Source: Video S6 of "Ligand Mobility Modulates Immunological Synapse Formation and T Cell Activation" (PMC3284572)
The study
The authors place T cells on glass-supported lipid bilayers that carry stimulatory ligands. By changing the ratio of two lipids (DMPC and DPPC) they change how freely the ligands diffuse in the bilayer, and they ask whether this affects T cell signalling at the contact surface.

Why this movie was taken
It checks, in primary cells, observations made first in the Jurkat T cell line. It shows a mouse CD4+ T cell blast transduced with ZAP70-GFP, a fluorescent version of a tyrosine kinase involved in T cell receptor signalling. The cell sits on a fluid bilayer (high ligand mobility) coated with anti-CD3 antibody (2C11), which engages the T cell receptor complex, and the adhesion molecule ICAM-1. A companion movie uses a low mobility bilayer. Live TIRF microscopy, so only fluorescence near the contact with the bilayer is seen; brighter grey means more ZAP70-GFP there. Single panel, 40 frames. The stated length is 160 s, which would be about 4 s per frame (inferred; no clock is printed). No scale bar; the time since first contact is not given.

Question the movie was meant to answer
How is ZAP70-GFP distributed at the contact surface, and does that distribution change over time on this bilayer?

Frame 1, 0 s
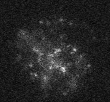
The T cell has already engaged the bilayer and begun recruiting ZAP70 to its contact surface. Anti-CD3 holds and gathers T cell receptor complexes, while ICAM-1 binds the integrin LFA-1 and helps the cell spread. In T cells generally, the kinase Lck phosphorylates ITAM motifs on the CD3 and zeta chains, and cytosolic ZAP70 docks there through its paired SH2 domains, is activated, and phosphorylates adaptors such as LAT. A ZAP70-GFP spot therefore probably marks a receptor microcluster with phosphorylated ITAMs, although the receptor itself is not labelled.

Here ZAP70 is unevenly distributed: small, discrete clusters sit toward the cell margin, while the brighter, irregular ones lie mostly in the middle of the contact, not yet merged into one compact central mass. The dim haze between them is probably unbound cytosolic ZAP70, or clusters too small to resolve, and its patchiness may reflect uneven closeness of the membrane to the bilayer.

On fluid bilayers, actin flow is known to carry receptor clusters inward, and ZAP70 tends to be lost as they reach the centre. The movie can test whether clusters here persist, move inward or fade when ligand offers little resistance. The central bias suggests some inward transport has already happened, but one frame cannot show it.

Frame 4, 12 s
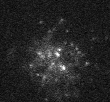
The T cell is pulling in its contact with the bilayer, and some ZAP70 clusters move inward while the central ones persist and keep their kinase. The footprint shrinks by about 15% by 12 s, mainly because the upper-left arm fades, nearly gone by then, while a streak forms above the contact; this is more likely membrane lifting and recontacting the bilayer than ZAP70 unbinding.

A small cluster near the upper margin shifts toward the centre in successive frames, and a left-hand cluster does the same; those on the lower left and right margins creep in only slightly, and two at the upper edge do not move. This unevenness suggests intermittent coupling to inward actin flow rather than uniform transport, though actin is not labelled.

In the middle, an elongated cluster becomes two compact, brighter spots, and the brightest one stays in place. Local receptor coalescence or further ZAP70 binding could explain this; there is no sign yet of ZAP70 loss at the centre. By contrast, a bright cluster to their right slides slightly outward, dims and splits in two, so not all movement here is centripetal.

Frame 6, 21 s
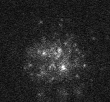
The T cell is remodelling its ZAP70 clusters individually, and the centre is no longer uniformly stable. The brightest central cluster stays in place and keeps its kinase, but the pair above it loosens: the larger spot loses intensity and breaks into a dimmer, irregular group while the upper one broadens. That could be ZAP70 leaving dephosphorylated ITAMs, or a receptor cluster spreading out; without a receptor label these cannot be separated. Meanwhile the left-hand patches give way to one compact, brighter spot slightly nearer the centre, probably local coalescence.

Transport remains uneven. The right-margin cluster creeps inward, the left-margin one barely moves, and a few spots beyond the main contact stay put, so these are probably not coupled to inward flow. A small cluster near the lower right margin, seen at 4 to 8 s but not at 12 s, returns at the same place by 16 s and persists, suggesting renewed recruitment or recontact at an established site rather than a new cluster.

The streak along the upper arm fades, while haze fills the darker area right of centre, more consistent with shifting membrane contact than signalling.

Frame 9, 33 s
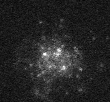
The T cell keeps drawing ZAP70 clusters inward while its central ones hold their kinase. A small cluster above the centre stays put until 25 s, then slips toward the upper central group. The right-margin cluster also speeds up after 25 s, but its path is partly sideways along the margin. Such stop-and-go, oblique movement fits intermittent coupling to actin flow, though local membrane movement could contribute. The left-margin cluster and two upper outlying spots stay fixed, whereas a third upper spot begins to slip inward by 33 s and a faint one well beyond the right margin also edges closer.

The upper central group, which had loosened, tightens by 25 s into compact bright spots that then partly join. My earlier suggestion of ZAP70 loss there now looks weaker; reversible clustering is more likely. The left-hand cluster persists and brightens, while the formerly brightest one dims slightly in place.

Below the contact, diffuse patches touch down most strongly at 25 s and weaken by 33 s, and the haze over the left flank recedes too, probably because flank membrane lands briefly and lifts while the centre stays closely apposed.

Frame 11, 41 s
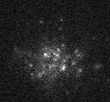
The T cell is splitting one of its central ZAP70 assemblies while keeping kinase in the others. The upper central group, partly joined at 33 s, separates by 37 s into a short chain of spots; by 41 s its uppermost spot is clearly dimmer. This again fits reversible clustering, though the dimming may include some ZAP70 loss. The left-hand and lower-right central clusters stay bright almost in place, so reaching the central region has not generally stripped them of ZAP70.

Small clusters also appear above the lower-right one by 37 s and nearer the right margin by 41 s, probably local recruitment or coalescence.

Transport stays selective: the lower right-margin cluster stops advancing inward and the left-margin one holds still. The outlying upper spot that had begun to slip continues inward, and the far-right spot does the same while broadening into a patch, so clusters well outside the main contact can still be drawn toward it.

The lower-left haze fades while a diffuse patch reappears on the left, probably shifting membrane contact.

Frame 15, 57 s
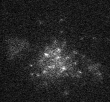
The T cell is extending or re-laying thin membrane onto the bilayer on both flanks, while ZAP70 clusters on the right flank travel inward and the central assemblies hold their place. On the left, a faint patch at 45 s grows into a broad sheet by 57 s. Its signal is diffuse and without bright clusters, so it is probably cytosolic ZAP70-GFP brought close by the membrane rather than kinase docked on clustered receptors.

The right patch differs. A compact spot there moves steadily toward the contact, and a second, appearing farther out at 49 s, follows it, even as haze spreads around them. Spots that keep their identity while moving are probably early receptor clusters coupled to actin flow, though retracting membrane could carry them.

The left-hand and lower-right central clusters stay bright almost in place. The upper central chain reduces to fewer compact spots by 49 s, and its uppermost member recovers, so the ZAP70 loss I suggested at 41 s now looks unlikely. A loose string at the lower-left edge resolves by 57 s into a compact cluster. Other right-flank clusters dim without reaching the centre.

Transport is still selective: the outlying upper spot creeps inward until about 49 s, then stalls, and the left-margin cluster does not move.

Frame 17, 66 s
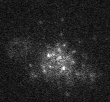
The T cell is now gathering the right side of its contact inward. Several clusters there move toward the centre together, and the lower right-margin one dims as it goes. The outer of the two travelling spots in the right-hand membrane patch brightens by 62 s and keeps moving inward by 66 s while the patch's outer edge withdraws; the inner one becomes lost in the haze. Their sustained travel supports my guess that these are early clusters, though membrane retraction could carry them as well as actin flow. The outlying upper spot creeps inward again, so its stall was only a pause. The left-margin cluster still holds position.

In the centre, the left-hand cluster edges inward and the lower-right one becomes more compact in place, both keeping ZAP70. The small cluster at the upper edge, faint at 57 s, brightens again by 66 s near its previous position, probably by local coalescence or recruitment onto a site that had persisted.

The left sheet fills out at 62 s, then fades by 66 s without forming bright clusters, which fits transient membrane contact with little receptor engagement.

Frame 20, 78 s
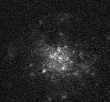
The T cell is pulling some ZAP70 clusters together at the edge of the main contact, while its central assemblies reorganise. Outside the lower-left margin, a small cluster moves inward through 70 and 74 s and is no longer separate by 78 s, when the cluster in its path brightens sharply. Merging of receptor microclusters probably explains this, though fresh ZAP70 binding could add to it.

In the centre, the left-hand cluster drifts inward, then broadens and dims by 78 s. The lower-right one holds its position but weakens, whereas the diffuse group between them tightens into a compact bright spot by 70 s and persists. ZAP70 is therefore not being lost uniformly at the centre; partial release or cluster dispersal could explain the dimming ones.

The collective inward movement on the right has largely stalled: one cluster still creeps in, but the lower right-margin one stays put. The left-margin cluster also holds. The left sheet nearly vanishes while haze spreads beside the upper-left contact, again probably shifting membrane apposition.

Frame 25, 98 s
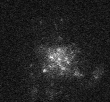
The T cell is keeping its central ZAP70 assemblies while their membership changes, so gathering and loosening there look reversible. The left-hand central cluster, which had broadened and dimmed, brightens again, joins its upper neighbour around 90 s, then stands alone as a compact spot by 94 s; lasting ZAP70 loss there now looks unlikely. The spot between the clusters persists, and a chain of weaker spots links it intermittently to the lower-right cluster, which stays in place but dimmer.

The lower-left cluster left by the probable merger holds its brightness and position for 20 s. It evidently keeps its kinase, but is not being carried inward at any visible rate. The outlying upper spot does creep inward, and so does a right-hand cluster now nearing the central assembly, so transport remains selective.

On the right, the flank's haze recedes while a separate patch appears farther out by 90 s and spreads at 94 s. A brighter spot lies within it at 90 s and again at 98 s, but not at that place between. The patch is probably renewed membrane contact; the spot may be an early receptor cluster, but such an intermittent signal cannot establish that.

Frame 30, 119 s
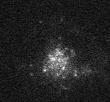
The T cell is settling membrane onto the bilayer beneath its lower margin, and ZAP70 becomes clustered there. Diffuse signal fills this region from 103 to 111 s; by 115 s it contains small spots, and some remain near the margin at 119 s as the outer haze recedes. Renewed membrane contact probably lets receptors engage anti-CD3, although better apposition could also reveal existing clusters.

The far-right patch fades by 107 s, but its bright spot shifts inward from 98 to 107 s before being lost at 111 s. That fits an early receptor cluster being drawn in, though retracting membrane could carry it. Nearer the contact, the right-flank group dims, then gives a compact spot by 111 s that holds its place, probably through local coalescence.

In the centre, the right-hand cluster enters the assembly by 107 s. The lower-right cluster brightens at 103 s and keeps its kinase in place, while the left-hand one broadens into a bright assembly. The spots between them regroup repeatedly without forming one central mass. The lower-left cluster dims by about a third until 111 s and recovers without moving, and the left-margin one is also fixed, so retention and local exchange continue alongside selective inward transport.

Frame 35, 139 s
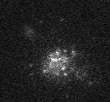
The T cell is still exchanging ZAP70 among clusters that mostly stay where they are, and one long-lived edge cluster dims abruptly. The lower-left cluster remains bright and fixed through 135 s, then loses about a third of its contrast at 139 s with hardly any movement. ZAP70 release, cluster dispersal or slight membrane lifting could explain this, and a drop in one frame cannot show lasting kinase loss. The bright cluster on the lower right flank also fades from 123 s without reaching the centre.

At the lower margin, one of the spots that followed the renewed contact brightens by 123 s, then creeps inward and becomes compact, consistent with coalescence or fresh recruitment. The outermost lower spots seen at 119 s vanish by 127 s, so receptor engagement there seems to have been sustained at some sites only.

In the centre, the left-hand and neighbouring clusters loosen at 131 s, then regroup into a bright band; the lower-right one dims and recovers in place, again suggesting reversible clustering.

The right flank's haze spreads, then retracts, while a detached upper-left patch appears and shifts toward the main contact by 139 s. Both are probably transient membrane contacts carrying cytosolic ZAP70.

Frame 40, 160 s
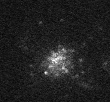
The T cell ends the movie with ZAP70 still concentrated in a patchy central assembly, while edge clusters turn over individually. The lower-left cluster recovers from 144 s and is compact and bright at 152 and 160 s, creeping only slightly along the margin, so its dimming at 139 s was temporary.

The lower-margin cluster dims by 144 s but keeps moving inward until it lies beside the lower-right central cluster, not clearly merged with it. The outlying upper spot, which had crept inward with pauses, moves on again and reaches the assembly's upper edge by 160 s. Both fit slow actin-coupled transport. The upper-right edge cluster loosens at 144 s; part of it probably joins the neighbouring spot nearer the centre by 152 s, leaving a faint remainder. The central band regroups into a broader, irregular patch.

The upper-left patch vanishes, returns at 152–156 s and vanishes again, supporting intermittent membrane contact. A right-flank spot, already distinct at 144 s, appears to slide along the flank and slightly inward, possibly an early cluster.

Over 160 s, then, this cell shows selective inward transport and continual local exchange, without wholesale central ZAP70 loss or one compact mass.

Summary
Anti-CD3 engages T cell receptors, Lck phosphorylates their ITAMs, and ZAP70 docks there; actin flow can then carry the clusters inward. This is known from other work, because only ZAP70 is labelled here. At 0 s ZAP70 clusters are scattered across a wide contact with a membrane arm at the upper left. By 12 s the arm is nearly gone, and ZAP70 becomes progressively more central. The left-hand cluster moves inward in stages: early patches shift centrally and condense by 21 s, the cluster advances mainly from 57 to 82 s, pauses until about 111 s, then moves on. An outlying upper spot creeps in, with pauses, until it meets the assembly's edge at 160 s. A far-right spot travels about a third of the contact's width inward by 62 s, and a right-hand cluster enters the assembly near 107 s. Around 78 s a lower-left cluster probably gains material by merging, dims at 139 s, then recovers. Flank membrane repeatedly touches down and withdraws, notably on the left at 45–66 s. By 160 s most ZAP70 lies in one patchy central assembly, and the footprint is less than half its starting area. Together, inward transport, local exchange and a shrinking footprint, probably from contraction, explain this.

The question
On this bilayer ZAP70-GFP is distributed as discrete clusters over diffuse signal, and that distribution changes: it starts broad and becomes more central. The brightest area holding half the signal shrinks to about a third over the movie. Central signal rises by over a third by 90 s although total signal falls, so the change is not just loss from the edge. Movement is uneven, since some clusters never move, and central ZAP70 persists although individual clusters dim and recover. In other T cells ZAP70 is reported to disappear as clusters move inward [PMC4923147]; wholesale loss is not seen here. In the low mobility companion, one cell's clusters are far more static: about 84% still have a cluster at the same place some 20 s later, against 43% here, and its half-signal area shrinks by only a third over 300 s. That fits ligand mobility permitting transport, but with one cell each it cannot show cause. The movie answers the question clearly for redistribution in this cell, but only partly for mechanism: receptor, actin and membrane are unlabelled, and time since contact is unknown.

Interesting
1. The lower-right central cluster keeps ZAP70 at essentially one position from 0 to 160 s while the left-hand cluster travels. Local pinning of ligand, or weak actin coupling, could hold it. I am confident of the immobility, not the cause. Image labelled anti-CD3, receptor and F-actin together, and measure local ligand recovery after bleaching.

2. Two faint spots above the main contact and one at the left margin stay fixed throughout while a nearby upper spot moves in. They lose roughly half their brightness, probably partly bleaching. They may be stalled receptor clusters, adhesive membrane tethers or cell fragments left on the bilayer. Confidence in any one is low. A membrane dye and receptor label would distinguish them, as would bleaching the spots to see whether cytosolic ZAP70 refills them.

3. The left membrane sheet spreads and withdraws (45–66 s) without bright clusters, whereas the right patch carries compact spots that move inward. The left sheet may probe the surface too briefly to trigger receptors. I am moderately confident it is transient contact. Combine interference reflection with ZAP70 TIRF, varying anti-CD3 density.

